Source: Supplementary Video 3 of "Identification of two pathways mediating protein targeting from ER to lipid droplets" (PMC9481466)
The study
In cultured Drosophila S2R+ cells, the authors deplete proteins by RNAi and ask how proteins such as the enzyme GPAT4 get from the endoplasmic reticulum (ER) to lipid droplets (LDs).

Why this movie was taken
It is an additional example of a cell–cell fusion assay. Cells depleted of Tango1 (an ER exit site protein), expressing Halo–GPAT4 and Sec23–eGFP (a COPII coat component at ER exit sites), were given oleate for 8 h and mixed with wild-type cells expressing a viral fusion protein and soluble mCherry. A brief pH 5.0 wash starts fusion, which lets wild-type contents, including Tango1, mix in. Columns, left to right: mCherry (fusion control); Halo–GPAT4; Sec23–eGFP in white with LDs in blue; merge with GPAT4 green, Sec23 magenta, LDs blue. The bottom row enlarges the boxed area (blank under mCherry). Live spinning disk confocal; clock in min:s from fusion initiation, 03:30 to 08:00, 10 frames, about 30 s apart if evenly spaced. Scale bars 5 µm (top) and 1 µm (bottom).

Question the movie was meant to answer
After fusion, does the distribution of GPAT4 relative to LDs change, when and at which LDs, and how does it relate in space to Sec23?

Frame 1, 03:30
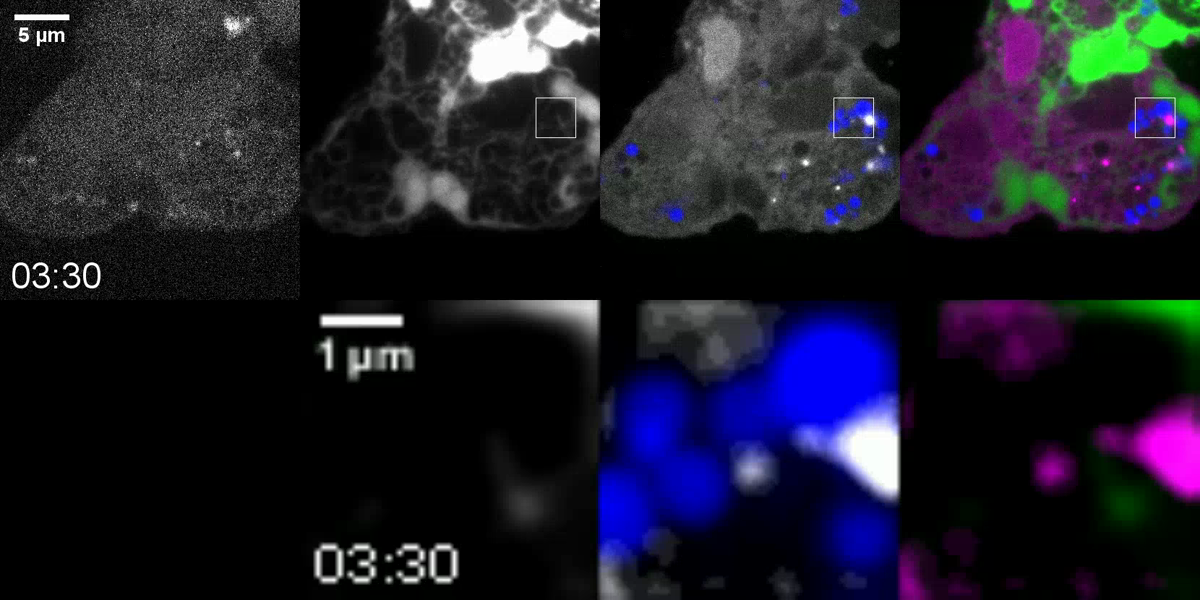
GPAT4, an enzyme of triglyceride synthesis, is still held in the ER, and the lipid droplets in the enlarged cluster lack it. GPAT4 sits in the membrane through a hairpin, so it can occupy both the ER bilayer and the single phospholipid layer around a droplet. Earlier work indicates that it reaches formed droplets along ER–droplet membrane bridges. Sec23 belongs to the COPII coat that buds cargo at ER exit sites, which Tango1 organizes. The assay asks whether restoring Tango1 from a wild-type partner lets GPAT4 onto existing droplets, and whether entry happens near exit sites.

At 03:30, Halo–GPAT4 traces a reticular ER network and fills very bright masses, probably membrane-rich ER in highly expressing cells. In the enlarged area it forms only a faint strand and spot beside the droplets, with no rings around them. Sec23 is diffuse in the cytosol but also concentrated in puncta: a large, intense one abuts the droplet cluster and a smaller one lies among the droplets. Exit-site-like assemblies are therefore already close to droplets that lack GPAT4, so proximity alone is not sufficient. Soluble mCherry is weak but above the cell-free background, consistent with early content mixing, though one frame cannot exclude autofluorescence.

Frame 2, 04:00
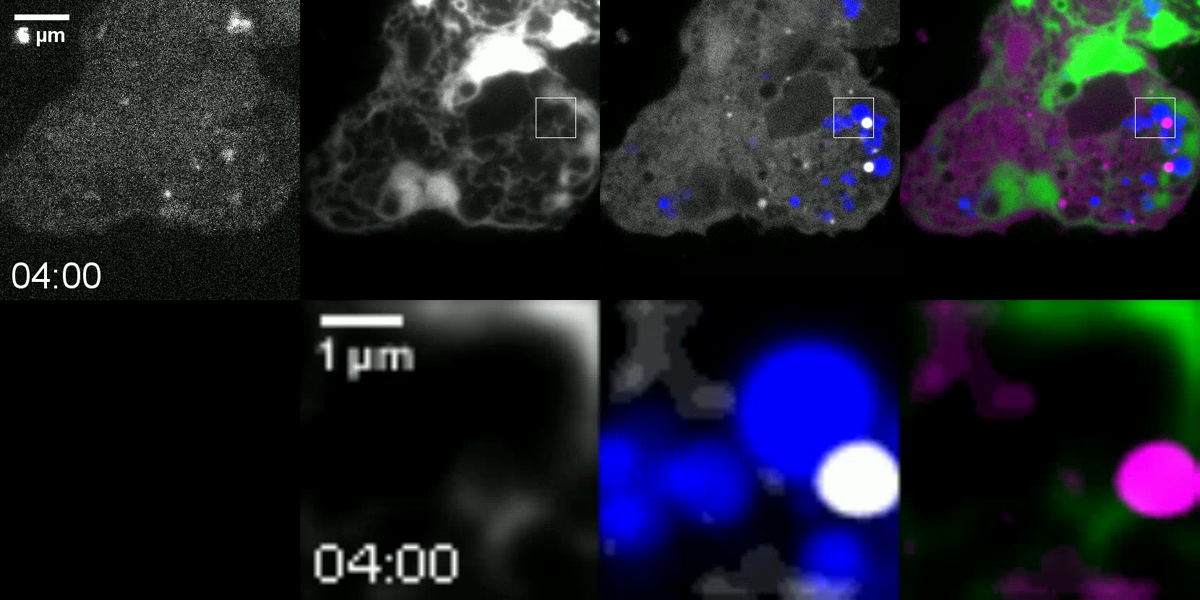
GPAT4 remains in the ER half a minute later. Beside the enlarged droplets it still forms only a faint strand that looks like an ER tubule, and even the largest droplet has no GPAT4 rim. Any Tango1 delivered by fusion has therefore not yet produced detectable loading here.

Sec23 now shows as two compact bodies, each pressed against a large droplet. The one in the enlarged area, a wedge cut by the box edge before, is now a round body about 1 µm across against the largest droplet, while the small punctum among the droplets has faded or left the focal plane. The second sits beside a droplet of about 1.7 µm lower in the same cell, where half a minute ago a blurred Sec23 patch lay against an out-of-focus droplet. Because droplet and coat sharpened together there, a focal shift explains much of the change, and new coat assembly need not be assumed. The strongly enriched diffuse Sec23 patch in the upper cell has dimmed toward the surrounding level, which could reflect the same shift or mixing. Soluble mCherry is still weak, with no clear rise.

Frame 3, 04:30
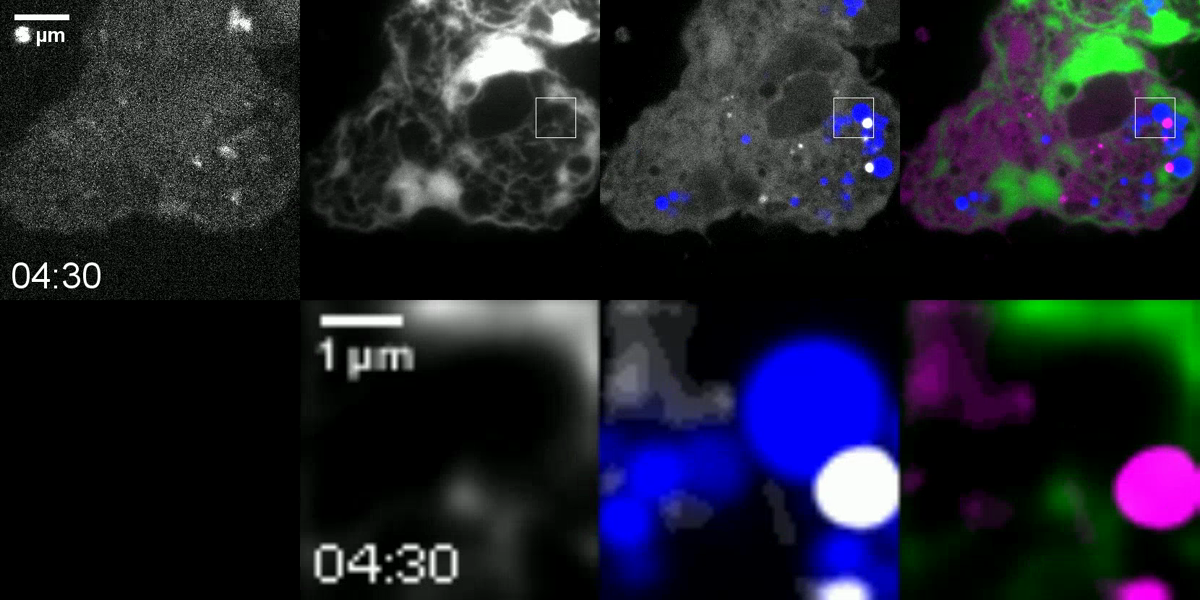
GPAT4 remains in the ER at 04:30, and the droplets in the enlarged cluster still have no rim of it. The faint strand between the largest droplet and its smaller neighbours now carries a slightly brighter GPAT4 spot. This could be an ER tubule or junction moving through the focal plane or an early local accumulation. It lies about a micrometre from the large Sec23 body rather than on it, so it is not evidence of entry at that site.

The large Sec23 body keeps its compact shape and its contact with the largest droplet, and the second body stays beside its droplet lower in the cell, so both look like stable assemblies rather than passing coat. Another bright Sec23 punctum has appeared next to the small droplet just below the large body, either newly assembled or moved into focus. Sec23 is therefore found beside more droplets before any clear GPAT4 loading. Soluble mCherry shows no convincing rise, so the extent of mixing remains uncertain.

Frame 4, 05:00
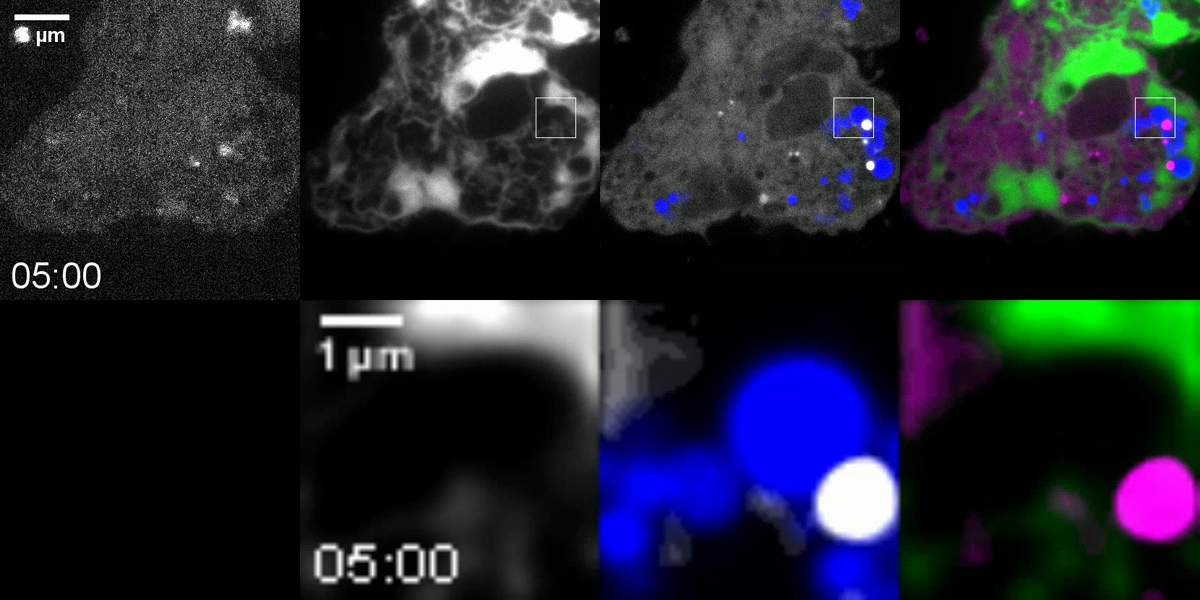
GPAT4 still lies in the ER at 05:00, and no droplet in the enlarged cluster has gained a rim. The brighter GPAT4 spot seen at 04:30 has faded back into a diffuse strand. It was therefore more likely an ER tubule or junction passing through focus than the start of sustained accumulation on a droplet. Near the lower edge of the same cell, however, GPAT4 now faintly outlines a droplet of about 1 µm at the tip of a GPAT4-rich ER patch. ER wrapping would look the same at this stage.

The large Sec23 body and the largest droplet have each shifted by a few tenths of a micrometre or less, yet they remain in contact. This fits a stable association, although crowding or shared drift of the cluster could also keep them together. The second large body also stays beside its droplet. The smaller punctum between them has nearly left the enlarged area but is still visible in the whole cell, so it has moved rather than disassembled. Soluble mCherry shows no clear rise. Persistent Sec23 contact has so far not been accompanied by GPAT4 loading at either large droplet; Tango1 itself is not imaged, so its arrival cannot be judged.

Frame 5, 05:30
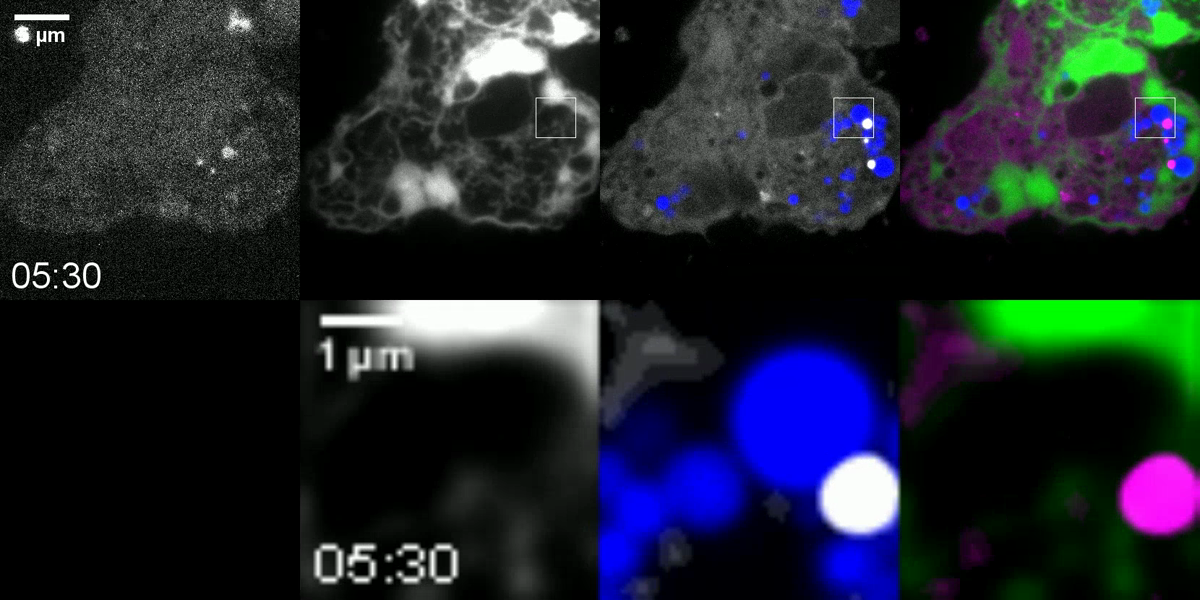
GPAT4 is still excluded from the enlarged droplets at 05:30. It remains in the ER network and dense ER masses, and only the same faint strand runs below the largest droplet, with no rim forming there or where the droplet meets Sec23. The ER itself is still moving: a bright GPAT4-filled mass is now more prominent just outside the enlarged cluster. ER rich in GPAT4 therefore lies within about a micrometre of droplets that lack it, so local supply of the enzyme is unlikely to be what limits loading. A missing or closed membrane route is the more likely limit. The droplet near the cell's lower edge keeps its faint GPAT4 outline, now slightly stronger; early loading and wrapping by the adjoining ER patch both remain possible.

The large Sec23 body keeps its size and contact with the largest droplet, and the second body also stays by its droplet. Fainter Sec23 structures are less persistent: the patch under the largest droplet has shrunk, and a pair of small puncta deeper in the cell is hardly visible. They may have disassembled or left focus; the neighbouring small droplets also look sharper and rearranged, so a focal shift is plausible. Soluble mCherry shows no clear rise.

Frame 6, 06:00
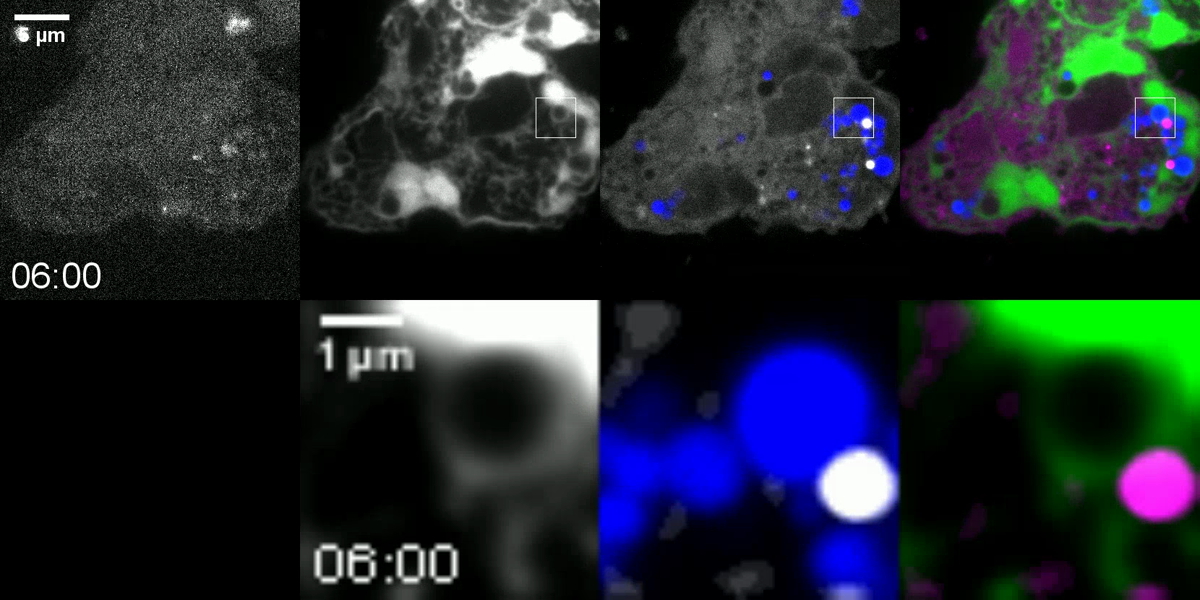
GPAT4 now appears around the largest droplet, the first sign of loading in this cluster. Between 05:30 and 06:00 a nearly complete Halo–GPAT4 rim has formed where only a faint strand lay before, following the outline of the droplet that has touched the large Sec23 body since the start. The small droplet just beyond that body has only a weak arc, little stronger than the ER strand already there, and the far-side droplets still lack rims. The droplet beside the second Sec23 body, at least as large, also has no distinct rim, so entry is selective and Sec23 contact alone does not predict it. The faint outline around the lower-edge droplet persists.

Minutes of exclusion followed by a rim within one interval fit a membrane bridge opening, possibly after Tango1 arrived, with GPAT4 then spreading through the droplet's monolayer. The entry point is unresolved: the rim also merges with the dense ER mass, which has itself grown or shifted closer. ER wrapping the droplet could look similar, so persistence and brightening are the test. The droplet and Sec23 body barely moved, which argues against a focal shift alone. Soluble mCherry still shows no convincing rise.

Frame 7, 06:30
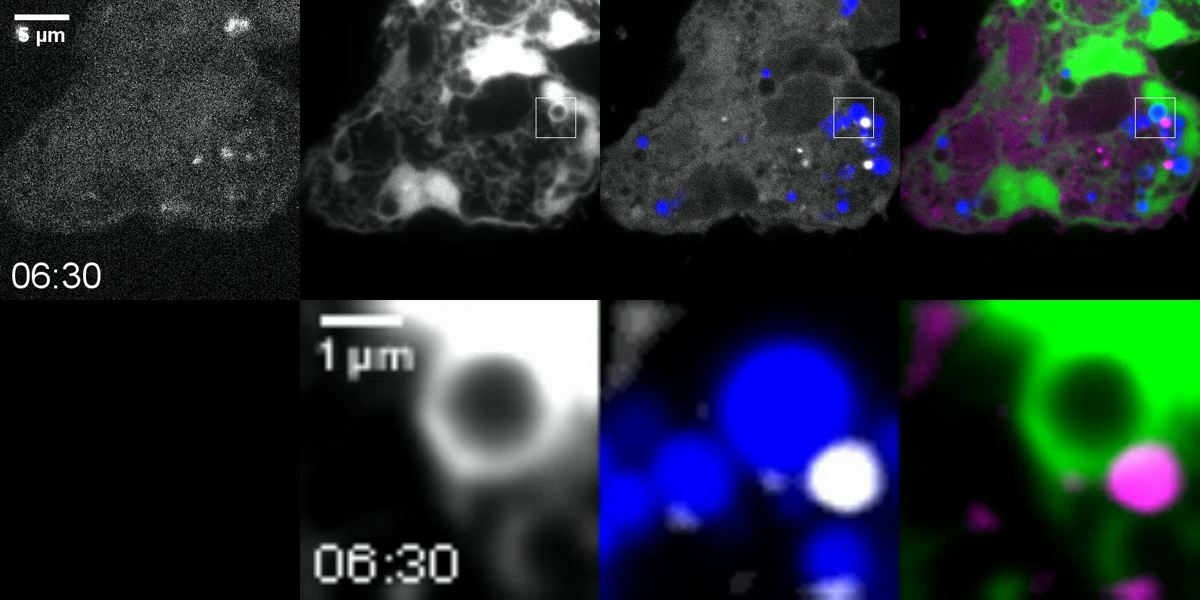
GPAT4 is accumulating on the largest droplet: the faint rim of 06:00 has become a bright, continuous ring within half a minute. The ring persisted and brightened, including on the side facing away from the dense ER mass, which favours real loading over a passing ER tubule. The enzyme is probably flowing from the ER through an open membrane bridge and spreading in the droplet's monolayer. Because the droplet has not visibly grown, this looks like delivery to an existing surface. Tight ER wrapping remains possible, as the GPAT4-rich mass now also presses closer.

The large Sec23 body still touches the droplet, and its edge now overlaps the GPAT4 ring. That places exit-site material at the loaded surface but does not mark the entry point, since the ring is brightest toward the ER mass. The small droplet beyond Sec23 keeps only a dim arc, and those on the far side still lack rims, so loading remains selective. Soluble mCherry shows no clear rise.

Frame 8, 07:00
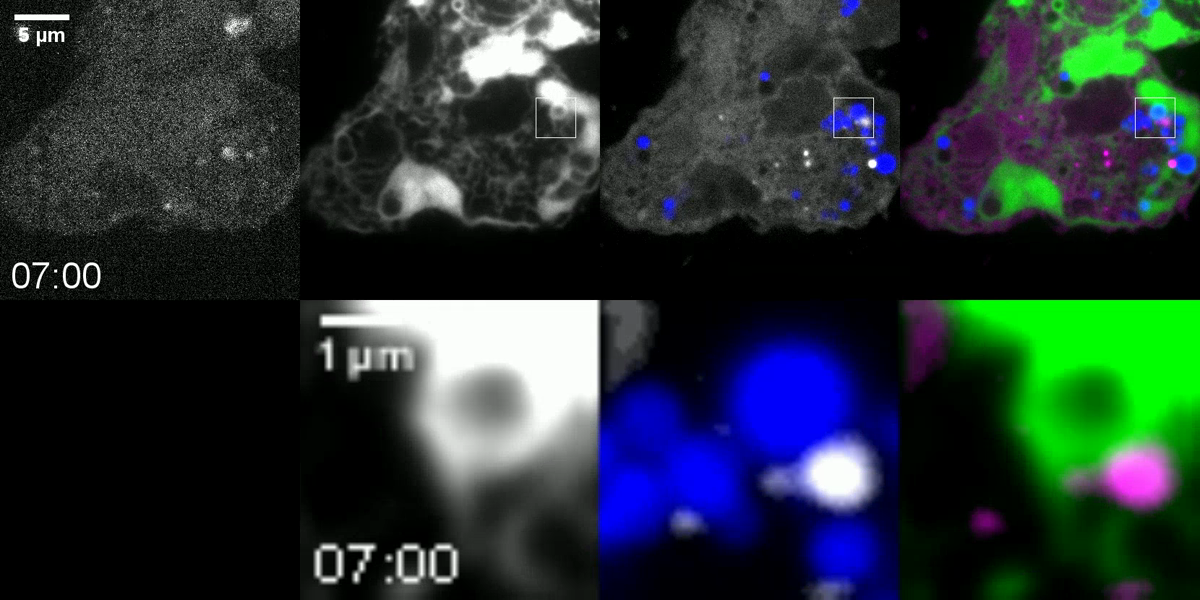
GPAT4 enrichment around the largest droplet continues, although the rise over this interval is harder to read as loading alone. The Halo–GPAT4 ring is slightly brighter and thicker, and its dark centre has narrowed and partly filled. Because GPAT4 should stay in the surface monolayer, a filled centre probably means the focal plane is nearer the droplet's cap, or that light is spilling over from the adjoining ER mass. The droplet's own profile, down from about 1.6 to 1.3 µm, fits a focal change. Still, a rim over three successive frames supports a lasting association, with ER wrapping not excluded.

The large Sec23 body remains against the GPAT4-bearing surface but has dimmed by about a third, and it now joins a small extension beneath the droplet, perhaps a neighbouring punctum that moved into contact. The second Sec23 body is not dimmer, so bleaching is not the cause; the cluster moving vertically out of focus could be, as could coat loss. The droplet beside that second body still has no distinct GPAT4 ring. The far-side droplets are in clear view and also lack rims, so loading remains selective. At the lower-edge droplet, GPAT4 has blurred into a filled patch. Soluble mCherry shows no clear rise.

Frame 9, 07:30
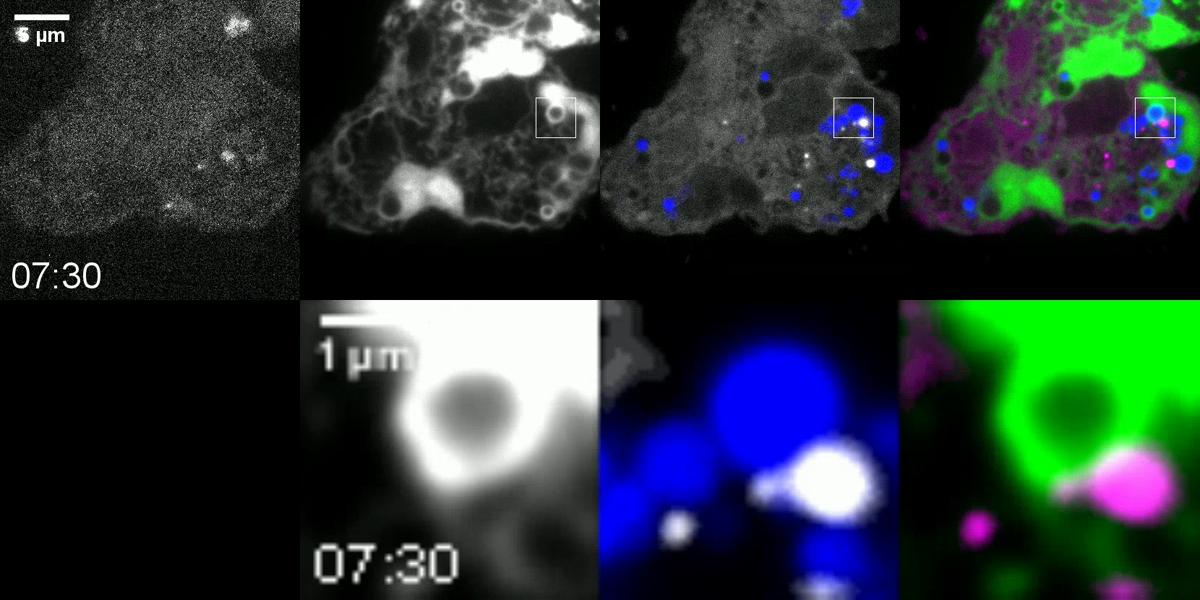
GPAT4 keeps its hold on the largest droplet, now as a sharply defined ring. Its centre is wider and contrasts more with the brighter rim, as the droplet's profile widens again to about 1.5 µm, which supports a focal change, rather than GPAT4 entering the core, as the reason it looked filled at 07:00. In the whole cell, the ring stands out more clearly from the neighbouring ER, making a stable coat on the monolayer more likely, although tight ER wrapping cannot be ruled out.

A second GPAT4 ring is now distinct around the droplet near the cell's lower edge. GPAT4 had faintly outlined this droplet since about 05:00, at the tip of an ER patch, before blurring at 07:00. The ring is now clearly brighter than the adjoining ER, which favours loading, though the start could lie anywhere in that period. No bright Sec23 body is visible beside it in this plane.

The first Sec23 body, with its extension, has partly regained its brightness, as expected if focus returned. The droplet of similar size at the second Sec23 body still lacks a distinct ring, and a compact punctum lies beside rimless far-side droplets, so nearby Sec23 alone still does not predict loading. Soluble mCherry shows no clear rise.

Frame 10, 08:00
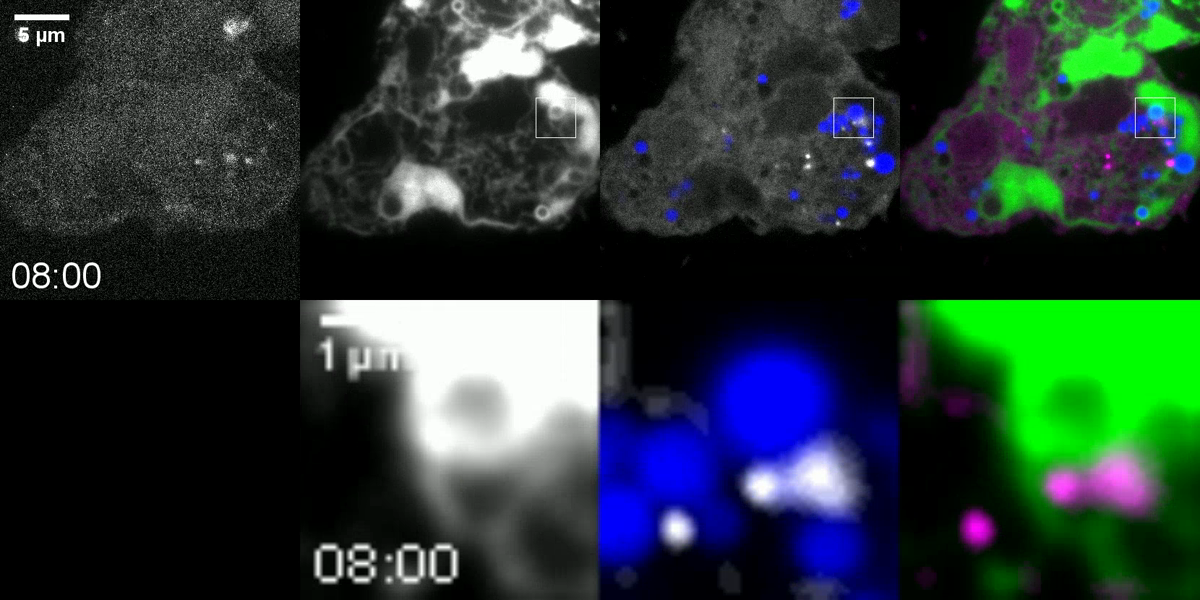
GPAT4 remains on the largest droplet in the last frame, two minutes after its rim first appeared, which supports lasting relocalization. The dark centre has narrowed and filled further as the droplet's profile shrank to about 1.25 µm, so focus or spillover from the adjoining ER mass probably explains it. Fainter GPAT4 strands extend below the ring, and the arc along the small droplet beyond Sec23 has brightened slowly since 06:00; this could be early loading or ER tubules. The far-side droplets still lack clear rims. The ring near the cell's lower edge persists and is sharper, and a small Sec23 punctum now lies beside it.

The large Sec23 body has dimmed again and lost its round shape, while its extension has become a bright punctum joined to it, under the loaded droplet. The body dimmed, recovered and dimmed over the last three frames in step with the droplet's apparent size, so vertical movement is at least as likely as coat redistribution. The second Sec23 body still touches its large droplet, which never gained a distinct bright ring. Sec23 thus adjoins loaded and unloaded droplets alike, so the entry point stays unresolved. Soluble mCherry never clearly rose, so linking loading to delivered Tango1 relies on the assay's design and controls.

